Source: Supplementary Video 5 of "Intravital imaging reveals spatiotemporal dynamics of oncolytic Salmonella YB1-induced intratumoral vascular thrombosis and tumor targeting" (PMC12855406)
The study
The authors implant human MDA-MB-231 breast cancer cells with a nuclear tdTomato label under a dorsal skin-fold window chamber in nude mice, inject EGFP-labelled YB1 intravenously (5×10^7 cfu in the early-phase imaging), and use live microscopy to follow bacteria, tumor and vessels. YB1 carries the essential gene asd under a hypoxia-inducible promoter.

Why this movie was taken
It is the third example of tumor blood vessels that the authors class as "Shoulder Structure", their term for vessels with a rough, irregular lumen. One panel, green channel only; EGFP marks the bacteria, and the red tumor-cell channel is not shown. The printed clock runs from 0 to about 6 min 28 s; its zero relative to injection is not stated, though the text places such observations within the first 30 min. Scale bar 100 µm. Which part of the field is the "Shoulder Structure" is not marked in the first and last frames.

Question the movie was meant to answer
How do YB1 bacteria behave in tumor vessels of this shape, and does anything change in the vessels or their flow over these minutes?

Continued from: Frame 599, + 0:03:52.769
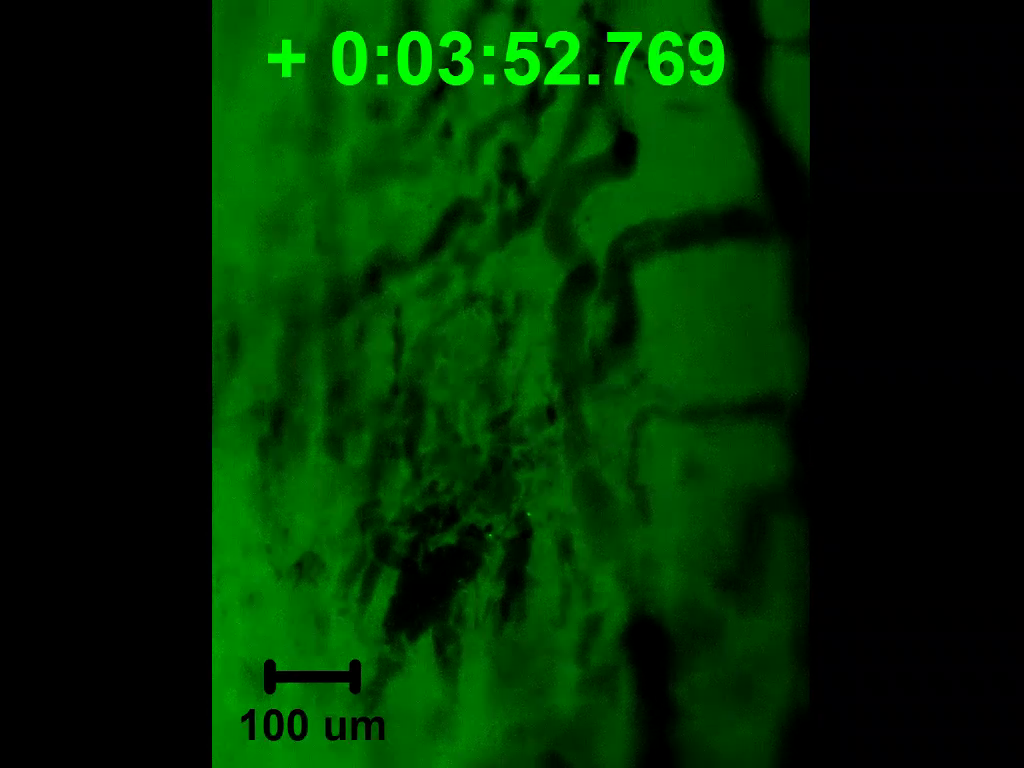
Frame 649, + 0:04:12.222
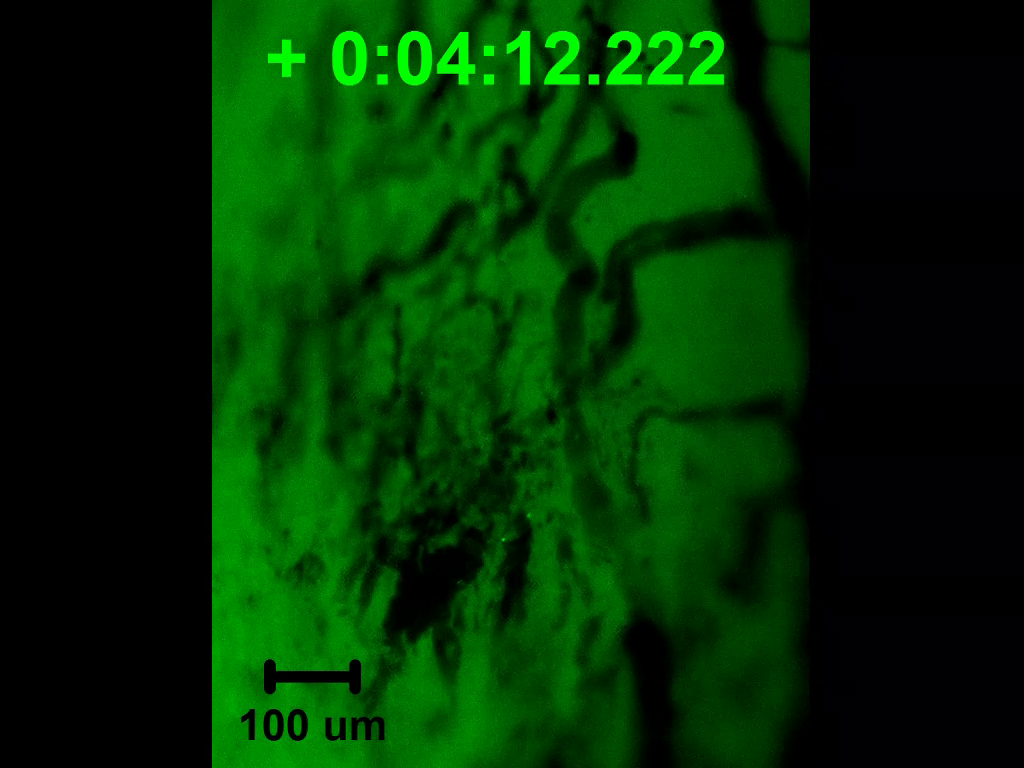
Two things change: the knot's trailing channel starts losing its red cells, and one YB1 candidate breaks into motion. The link between knot and channel, dark since about 0:25, pales steadily from 3:52 and has a clear gap by 4:12. Fewer red cells are entering it, perhaps because a feeder has slowed or blood has been diverted. The coil darkens at about 3:54, while the smooth-walled trunk stays red-cell-poor, with pale lengthwise streaks coming and going and its width unchanged. Red cells are thus being shared out differently across the network.

The candidate nearer the dark patch can be followed through every image. It moves about 19 µm in some 5 s, reaching roughly 5 µm/s, pauses near 4:00, returns about 13 µm by 4:08 and advances again by 4:12, while its neighbor stays fixed. A continuous track makes this one moving object, not two specks trading focus. The reversal fits a cell or clump rocked by nearly stagnant blood, tethered loosely, or swimming, better than one rolling in steady flow. No bacterial build-up is evident at the bend.

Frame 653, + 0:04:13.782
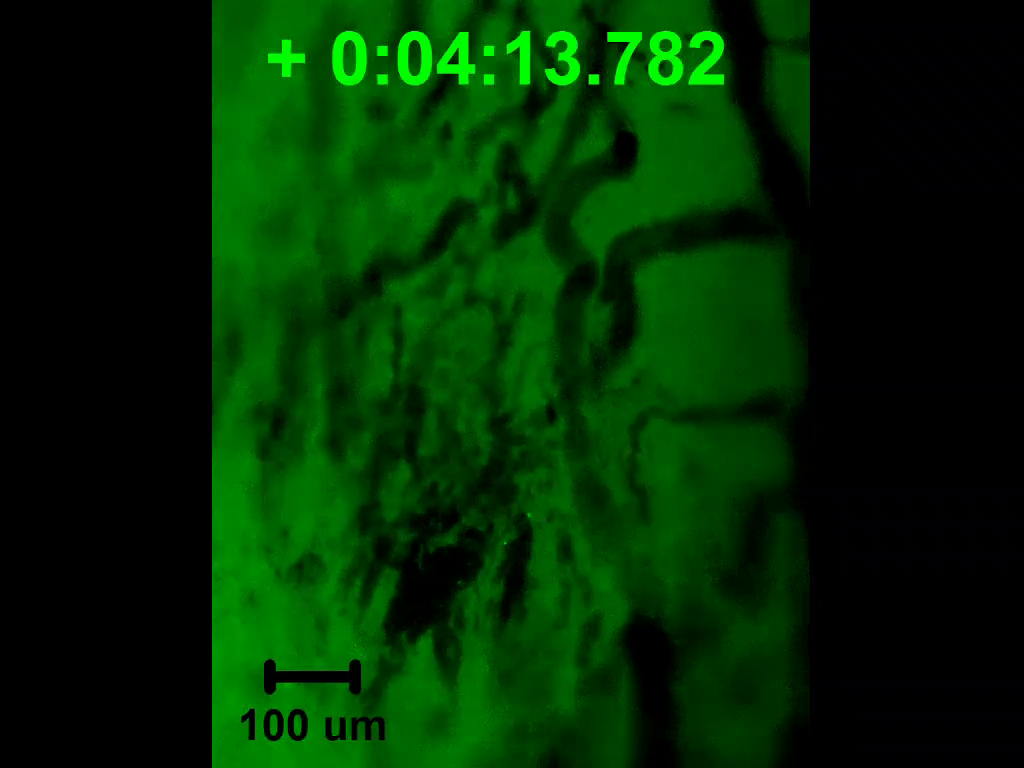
The blood columns show no clear change over these 1.6 s. The smooth-walled trunk looks less streaked at 4:13.8 than at 4:12.2, but its overall darkness is the same, and the fine mesh by the side branch, the knot and the tumor channels soften together, so slight tissue movement or defocus explains the smoother look. It remains poorer in red cells than in the first minutes, at unchanged width. The coil keeps its even column, the gap between the knot and its trailing channel persists, and the dark patch does not spread.

The fixed YB1 candidate holds. The other moves a further 2 to 3 µm in its renewed advance, so it is not caught; it looks dimmer as the image softens. No new bacteria visibly gather at the bend.

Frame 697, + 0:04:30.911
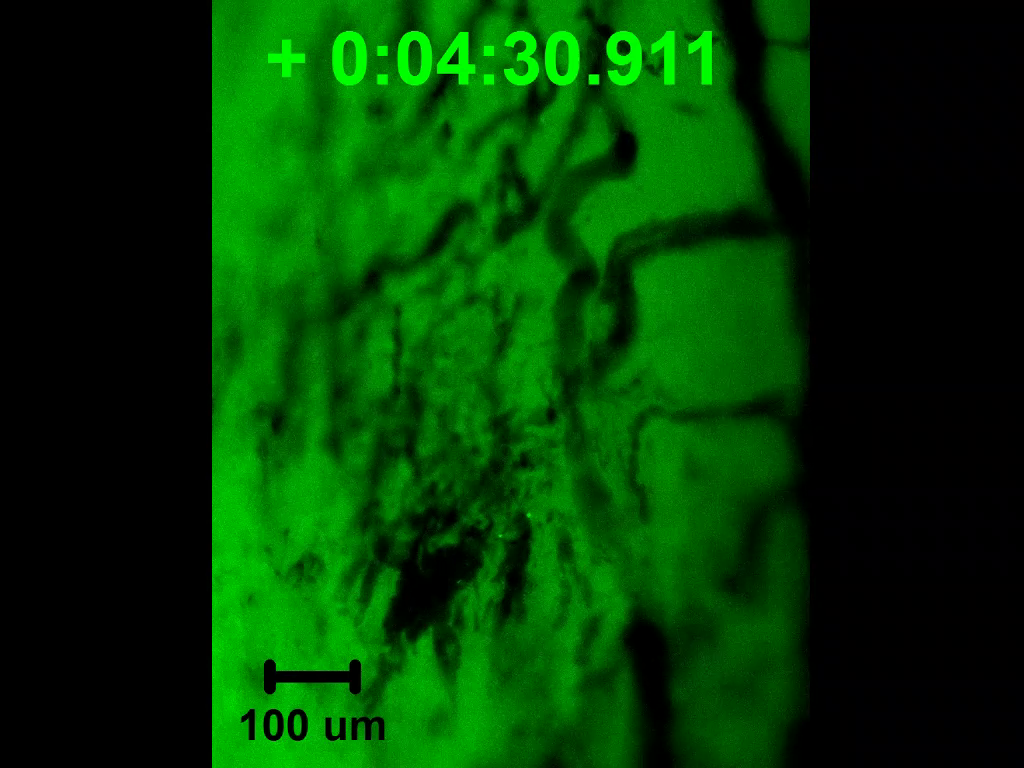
The mobile YB1 candidate keeps shuttling beside the dark patch. It finishes its advance by 4:15, rests near there to about 4:23, then slides back some 13 µm and is still by 4:28, while its neighbor stays fixed. It is tracked in every image, so the motion is real. Back-and-forth movement of 10 to 20 µm at a few micrometers per second fits a loosely held cell or clump in blood that sloshes rather than flows through; swimming or a short tether remain possible.

The smooth-walled trunk stays red-cell-poor around a steady average. It is somewhat darker at about 4:17 and shows a pale streak through the bend and upper limb by 4:31, but overall tissue brightening exaggerates that last contrast. Streaks suggest red cells and plasma travelling in separate lanes. The trunk keeps its width, and the coil shows no matching streak. The knot's trailing channel remains cut off by its pale gap.

A faint speck appears at the inner edge of the coil in two images near 4:27 and 4:28 and is gone afterward, possibly a passing YB1. No bacterial build-up marks the bend.

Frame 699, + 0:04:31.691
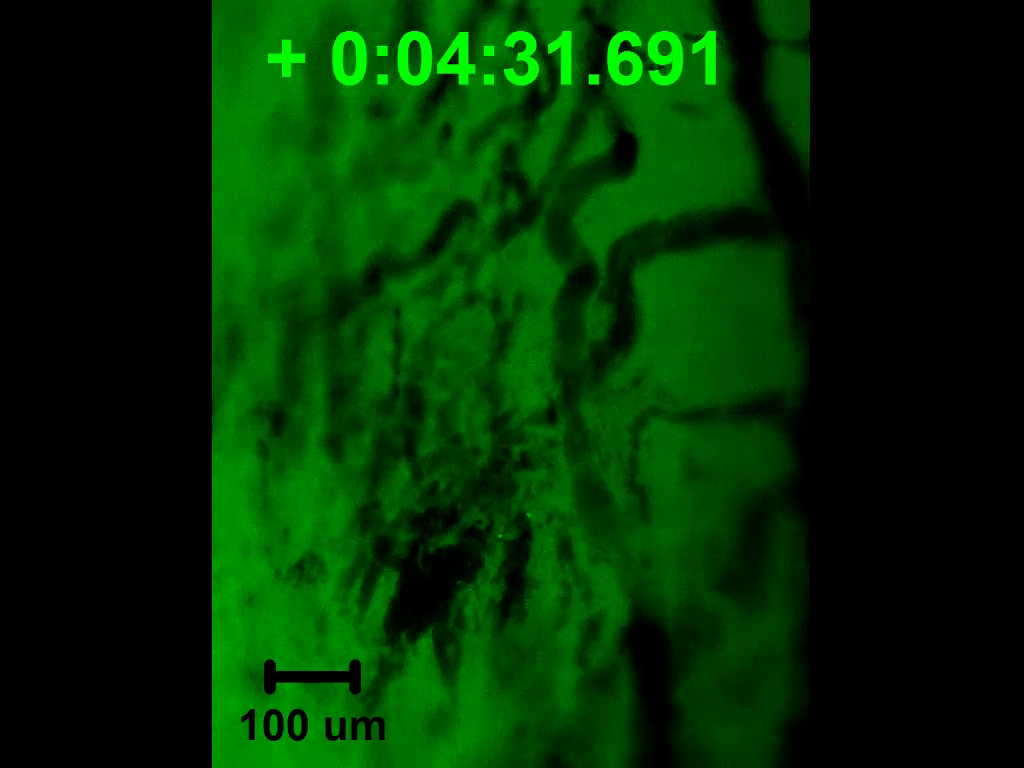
The smooth-walled trunk changes only slightly within this 0.8 s. The pale streak that ran through the bend and along the upper limb at 4:30.9 gives way to a more even, mottled column at 4:31.7, and both limbs are a little darker, but the bend is not. A shift this small lies within the fluctuation of the preceding seconds, and the whole tissue dims at the same time, which hides contrast. Moving lanes of red cells and plasma would do this; it does not show refilling. The trunk keeps its width, with no sign of constriction.

The descending limb can now be followed more clearly toward the coil's continuation, suggesting that the two may join there. Since blood in the trunk moves from that end toward the bend, a junction there could be where its red-cell supply is set.

Both YB1 candidates hold their positions beside the dark patch, which does not spread. No bacteria visibly gather at the bend, so local plugging by YB1 remains unsupported.

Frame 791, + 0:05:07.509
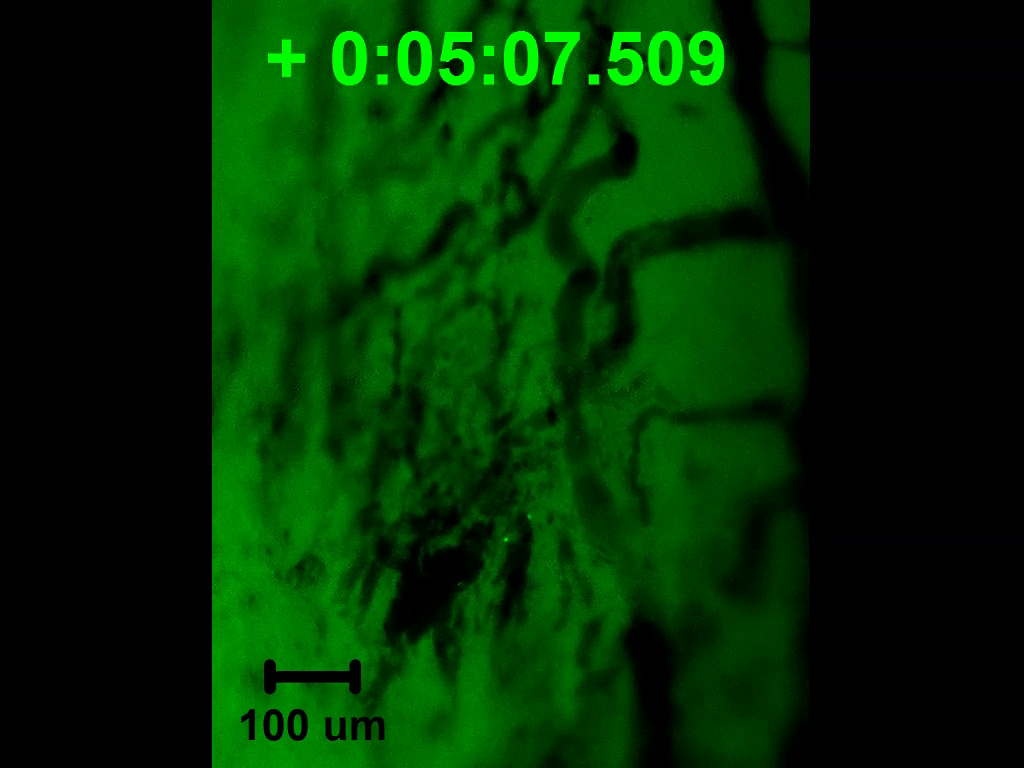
The mobile YB1 candidate makes its longest excursion so far. Still at first, it advances about 20 µm between 4:34 and 4:43, rests there to about 4:48, and slips back some 10 µm by 4:53, where it stays to 5:07. Its neighbor does not move, so tissue motion is not the cause. Advance, pause and partial return suggest a weakly held cell or clump pushed to and fro by local blood shifts, or one that swims; the movie cannot separate these.

The smooth-walled trunk stays red-cell-poor compared with the first three minutes. It is slightly darker from about 4:37 to 5:05, then pales sharply at the bend at 5:07. Pulses of plasma-rich blood arriving from the descending limb would do this. The coil darkens near 4:41 and keeps a fuller column, and the trunk keeps its width, so there is no sign of constriction. The knot's trailing channel remains separated by its pale gap, so its red-cell supply has not returned.

The patch does not spread, and no bacteria visibly gather at the bend.

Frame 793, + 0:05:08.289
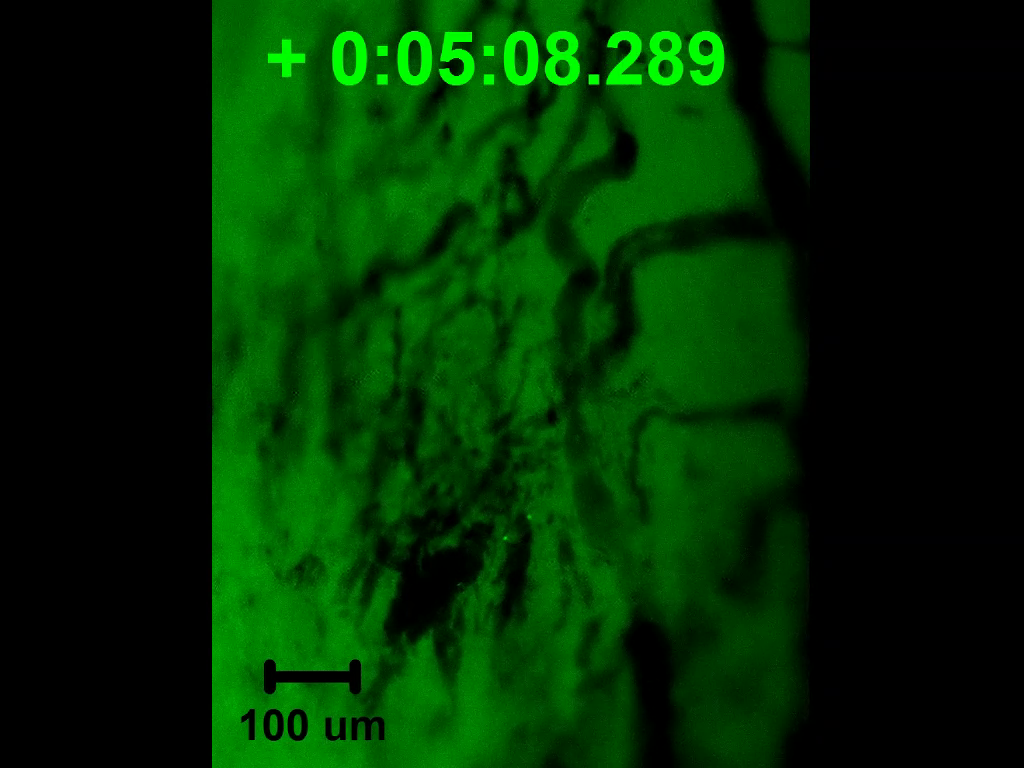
Plasma-rich blood is probably passing through the smooth-walled trunk's bend. Over this 0.8 s the bend stays at about its palest so far, with a darker outer margin around a pale core that runs a short way back along the upper limb, while the descending limb keeps a darker column. Red cells and plasma are probably sliding past each other in lanes on their way from the descending limb toward the outer limb. The rearrangement between these two images is small, so by itself it shows neither recovery nor arrest. The coil stays even and the trunk keeps its width, with no sign of constriction.

Both YB1 candidates beside the dark patch hold their positions to within a micrometer or two. The mobile one dims a little, which over so short a time is more likely focus than release. The patch does not spread, and no bacteria visibly gather at the bend.

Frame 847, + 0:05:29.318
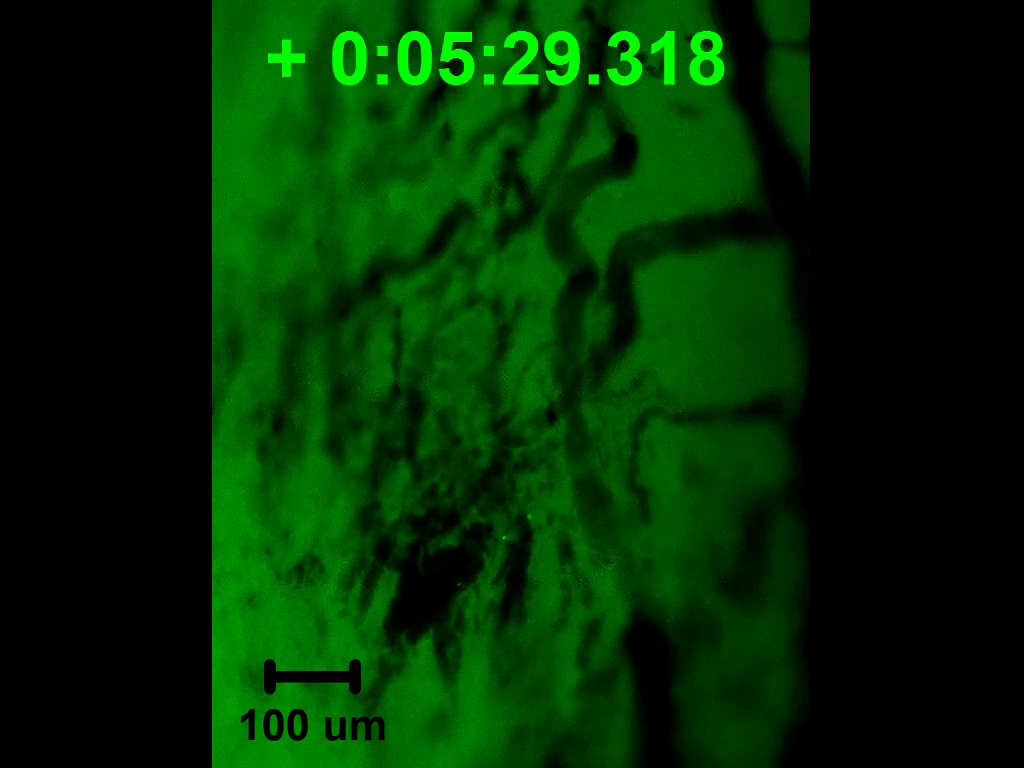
The pale pulse in the smooth-walled trunk passes, and the column returns to the moderately red-cell-poor state it has held since about 3:42. The bend, very pale at 5:08 to 5:09, darkens by about 5:11, with a shorter pale moment near 5:17. It looks almost uniform at 5:19 to 5:25, but its limbs remain clearly paler than in the first three minutes, so this is not a full refilling. A brief plasma-rich stretch moving through explains it; the trunk keeps its width. The coil changes little, and the descending limb can again be followed toward the coil's continuation, supporting a junction there.

A faint speck sits at the inside of the trunk's bend in one image at 5:22 and is then gone, possibly a passing YB1 but too brief to call arrest. The mobile candidate rests within about 3 µm, its quietest stretch since before 3:53, and the fixed one holds, as does the faint third speck at the patch's inner edge. No bacterial build-up accompanies the change.

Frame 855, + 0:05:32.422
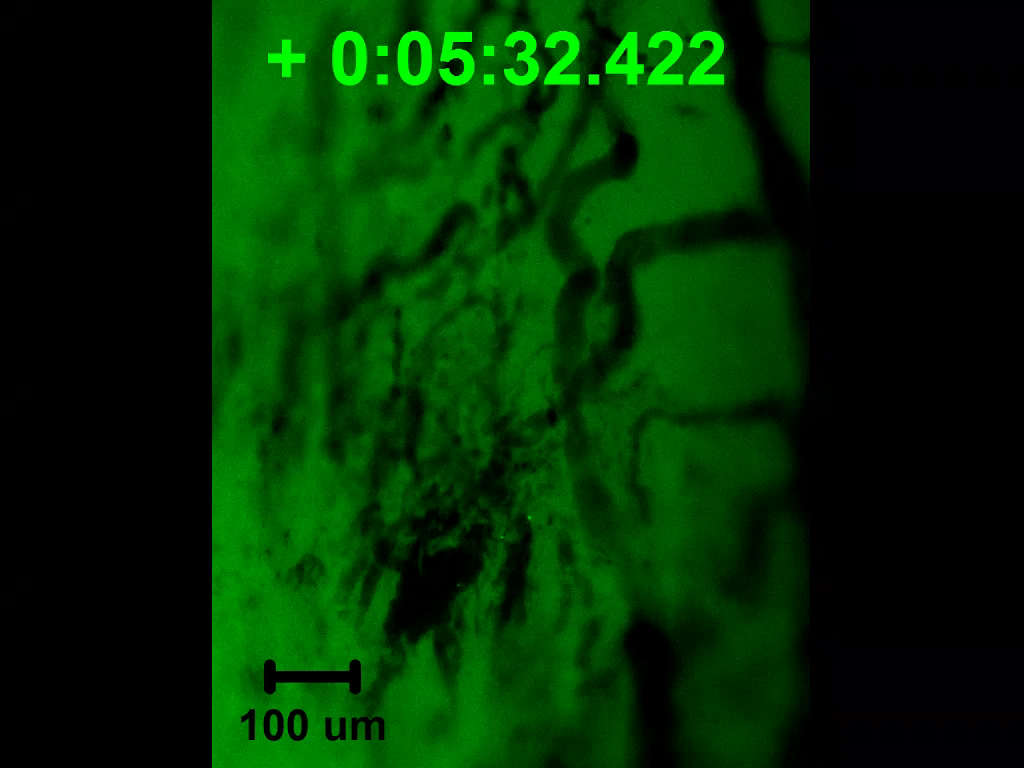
Both limbs of the smooth-walled trunk pale a little further, so still fewer red cells are probably reaching it. The outer limb lightens from about 5:29 to 5:32 and the descending limb follows the same course, while the bend keeps the same level with faint lengthwise streaks. The tissue brightens and then dims over these seconds, which first exaggerates the streaks and then hides them, but the limbs remain pale after the tissue has dimmed, so the change lies partly in the blood. The trunk and coil keep their width, and nothing suggests arrest.

Both YB1 candidates beside the dark patch stay in place, the mobile one shifting only 2 to 3 µm and dimming, probably from focus. The faint third speck at the patch's inner edge also persists; it may be a lodged bacterium, though it is dim. No bacteria visibly gather at the bend.

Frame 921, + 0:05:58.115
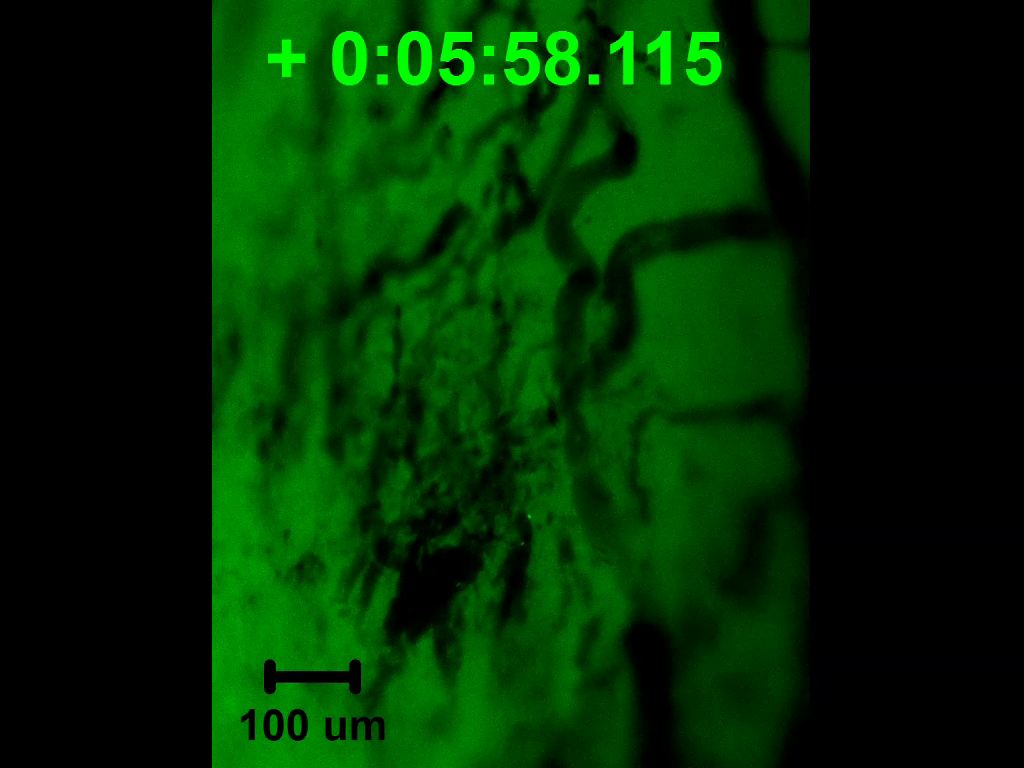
The mobile YB1 candidate leaves the dark patch's edge and crosses to a neighboring channel. It first slides back about 6 µm by 5:40, then from 5:46 advances some 23 µm in about 8 s, peaking near 4 µm/s, across the pale gap to the dark channel whose tip carries the fixed candidate. It is seen in every image of this run, so different specks coming into focus do not explain it, and the fixed neighbor rules out tissue motion. Such speeds are far below ordinary blood flow. They fit a cell or clump shed from a weak hold and carried by sluggish plasma, or one that swims.

Red cells shift again at the same time. The knot's trailing channel pales further from about 5:47, the upper tip of the dark patch begins to thin, and the coil darkens near 5:48, while the smooth-walled trunk stays red-cell-poor and streaked at unchanged width. The bacterium's run and these changes coincide, so a local pressure shift could have moved both, but that is a guess. No bacteria visibly gather in the trunk.

